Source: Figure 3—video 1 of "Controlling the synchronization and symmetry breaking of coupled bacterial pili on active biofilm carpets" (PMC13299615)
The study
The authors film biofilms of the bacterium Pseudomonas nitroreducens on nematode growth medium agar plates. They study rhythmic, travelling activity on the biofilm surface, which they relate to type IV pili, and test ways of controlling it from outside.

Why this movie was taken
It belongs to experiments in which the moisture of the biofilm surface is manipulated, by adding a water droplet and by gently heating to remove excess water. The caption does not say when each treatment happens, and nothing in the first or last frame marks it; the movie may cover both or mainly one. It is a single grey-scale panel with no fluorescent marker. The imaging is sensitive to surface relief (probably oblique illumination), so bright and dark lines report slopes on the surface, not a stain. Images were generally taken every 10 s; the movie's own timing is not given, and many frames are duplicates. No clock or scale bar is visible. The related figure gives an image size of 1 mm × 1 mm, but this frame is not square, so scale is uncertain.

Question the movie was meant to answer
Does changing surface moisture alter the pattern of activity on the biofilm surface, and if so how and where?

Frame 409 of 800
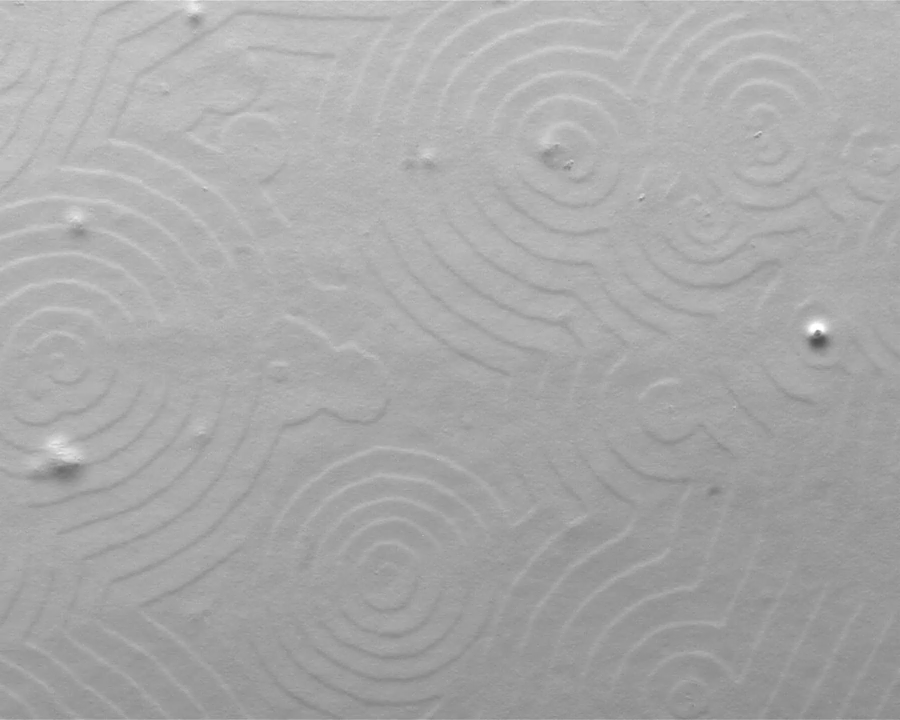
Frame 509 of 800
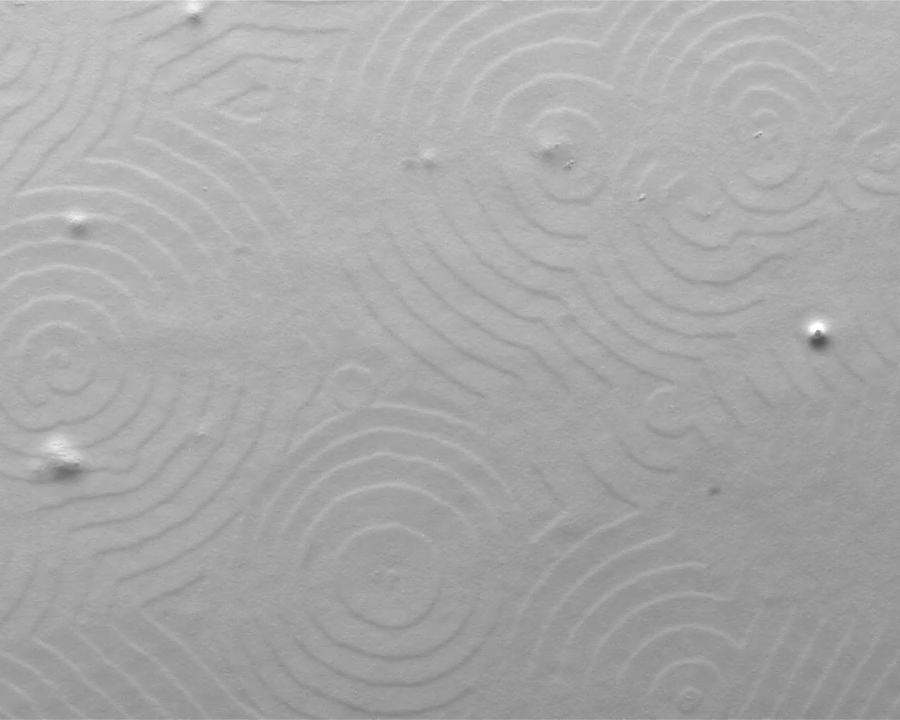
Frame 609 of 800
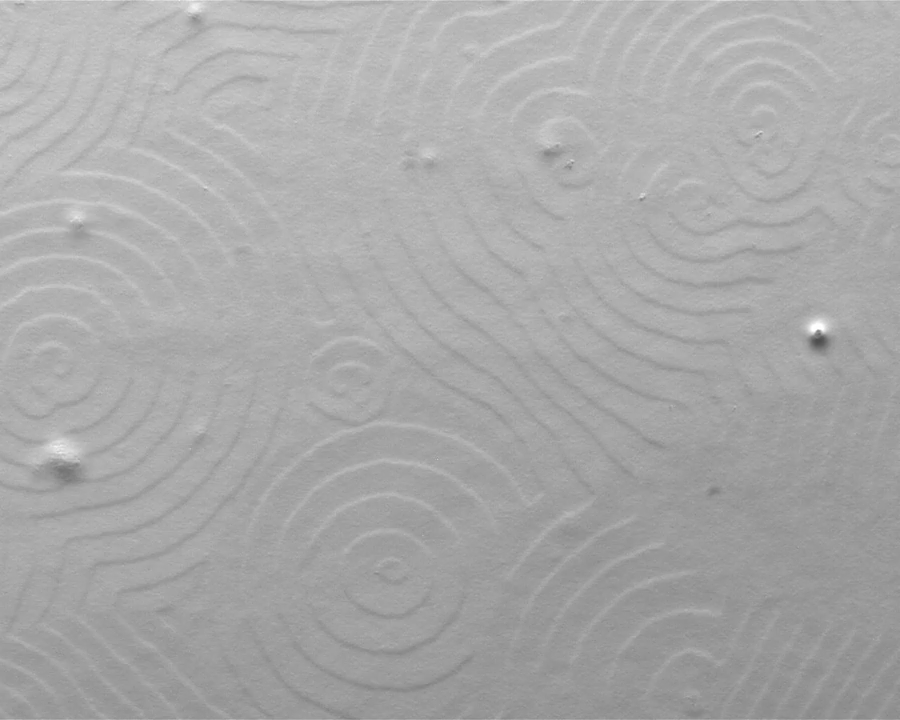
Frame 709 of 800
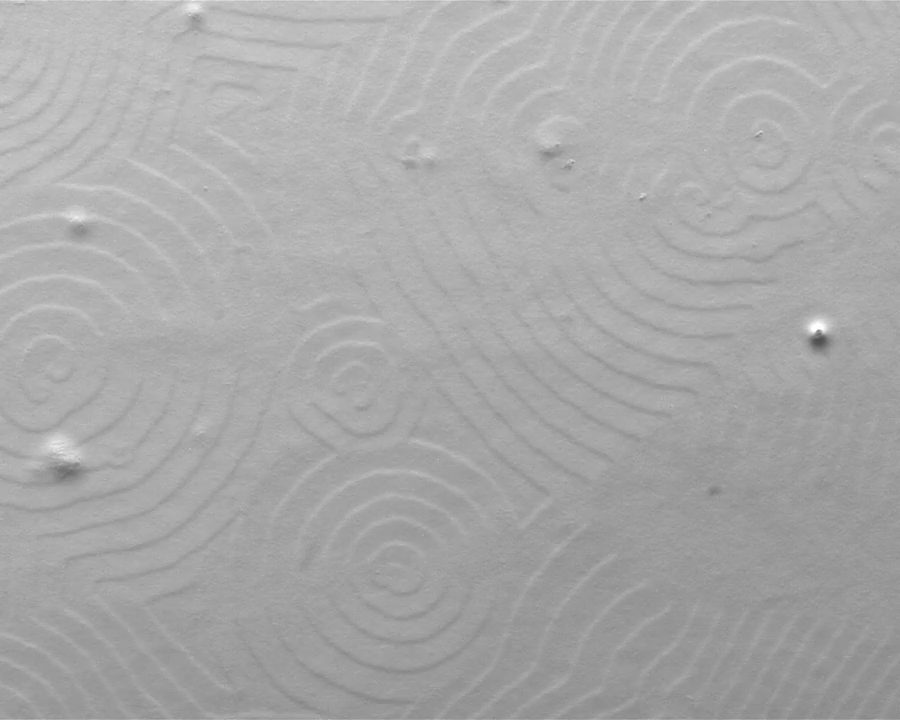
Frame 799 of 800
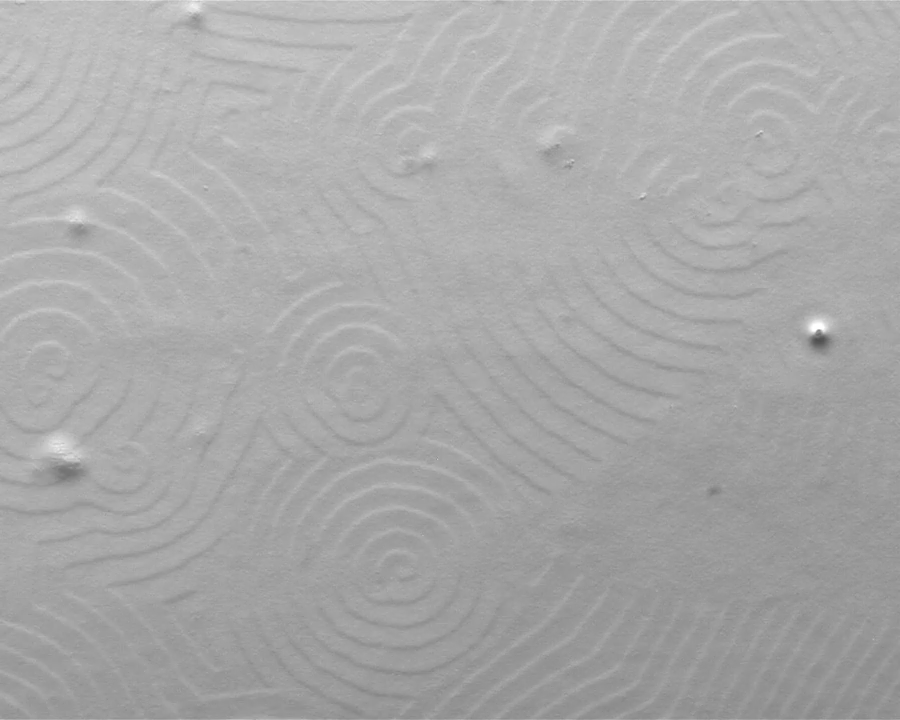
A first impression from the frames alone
A roughly 10% change in tempo goes with a near doubling of wave spacing. Seen: the interval goes from about 4.7 to 5.1 and back to 4.8 frames, while inner gaps nearly double and then shrink by about a third; widely spaced fronts run faster. Such a steep relation between interval and speed is expected either close to a recovery limit or, in coupled oscillators, where wave number depends on how far the core's frequency exceeds that of the surroundings and spacing diverges at equality. The two differ: around the original pacemaker early in the movie, tripled frequency barely changed speed, so the medium seems to have moved from a flat to a steep regime. That change of regime is not explained in the notes.

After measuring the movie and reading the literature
Small rhythm changes strongly alter biofilm wave spacing
On one warmed bacterial biofilm, a wave source that slowed by about a tenth nearly doubled the spacing of its rings, and wherever waves of two tempos met, the faster waves were almost always the more tightly packed.

What is missing first: nothing here identifies the mechanism, the relation was not convincingly repeated in another movie (0 of 5 opened, 2 measured), and the early flat regime could not be measured reliably.

The episode itself is real. As this biofilm is warmed its waves speed up; then the lower centre slows slightly while its rings spread apart, and both reverse. On its upper inner side the interval goes 4.60, 5.13, 4.82 file frames and spacing 23, 42, 25 px at 410, 530 and 710. Kept frames all differ and the frequency is continuous below the sampling limit. Four of five sources show a similarly steep rise in spacing; two show the clean return.

Collision seams give the best test. There, neighbouring patches carry waves from different sources. The faster side was the more tightly packed in 176 of 177 seam blocks, and in all 115 with a clear tempo difference. The pooled slope against squared wave number is 34.7 (33.2-36.0), r 0.88; the lower centre's history gives 33.9. But the slope drifts from 46 to 26 across epochs, is 24.6 for same-direction pairs, and following single sources in time often gives poor correlation, even negative at the left and upper right. About half the tempo spread across seams remains unexplained.

The change also travels. At the lower centre it takes 54-84 frames to cross 90 px and at the bottom right 42 frames to cross 75 px, much slower than the fronts. That argues against a field-wide switch at these two sources. At the other three no such lag was resolved.

One universal curve fails: spacing ranges widely at one tempo, and the far corner tightens from 29 to 20 px at an unchanged interval. Curves that shift with place and time favour coupled oscillators in the first reader's test, but an excitable surface with varying properties would shift too, and linear and quadratic forms fit equally. The proposed change from a flat to a steep regime is not shown. Why the core slowed is inferred: it looks compact, then a broad disc, then curled, at a place near one the authors mark as a nonuniformity.

The paper shows stills of this movie and, elsewhere, period against temperature; it plots no spacing against tempo. The form of relation is classical in heterogeneous oscillatory media (PMC4855178). What may be new is measuring it in a pili-driven biofilm, once.

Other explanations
Frame duplication or aliasing: 5%. Frequency is continuous and spacing is read within single time windows.

Field-wide change of temperature or moisture as the sole cause: 20%. Against: lag of 54-84 frames at the lower centre, and sources changing at different times or not at all. For: 3 of 5 sources show no measurable lag, and the fitted offset frequency drifts everywhere, 0.356 (file 340), 0.380 (460-540), 0.353 (740). It probably supplies the slow background.

One common recovery curve: rejected as a single curve, under 10%. At intervals 4.75-4.85 spacing spans 24-37 px and at 5.15-5.25, 28-43 px (5-95%).

Recovery-limited excitable surface with properties that vary from place to place: 40%, fully open. Group velocity against wave number would separate it from oscillators, but the two regression directions trend oppositely at low wave number.

A medium switching from a flat to a steep regime (first reader): not shown, about 20%. Warming raised source and medium together early on, so early points need not trace one curve. The test itself failed: early spacings scatter 40-170 px.

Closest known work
Nearest opened: PMC4855178 (passages read), theory of waves in heterogeneous oscillatory media. Same: frequency is linear in squared wave number with the natural frequency as offset, and wave trains at one frequency take different wave numbers in different submedia. Differs: one-dimensional equations, no biofilm, no measured relation.
PMC13299615 (source, opened): same movie; period against temperature, spiral-target transitions, nonuniformities as triggers, and a non-reciprocal oscillator model with an excitability term. No frequency-spacing relation.
PMC6408547 and PMC10027319 (Dictyostelium; search results only, a check, not opened): inhomogeneity or core circulation sets wave frequency in a chemical system.
Liu et al. 2024 on P. aeruginosa pili spirals, cited by the source, was not found, so overlap is unchecked.
Left as new: the measured steep relation, and the slow outward lag at 2 sources, in a pili-driven biofilm.

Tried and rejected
Needed tests not run or failed: local periodic stimulation at fixed temperature (needs a new experiment); early flat-regime spacings (unreliable); oscillator against excitable by group velocity (undecided); defect counting at the core (phase coverage too sparse); repeat in another movie (weak or no data); reading adjacent file frames for duplication (movie cannot be reopened).
Outward lag at other sources was run: positive at bottom right only, not at left, upper right or top right. The inner boxes at left and upper right sit near an optical sign flip or core, so their spacings there (up to 160 px) are not trusted.
Withdrawn from my first draft: zero seam intercept as evidence; outward creep as a general property.
Checks failed to give output.

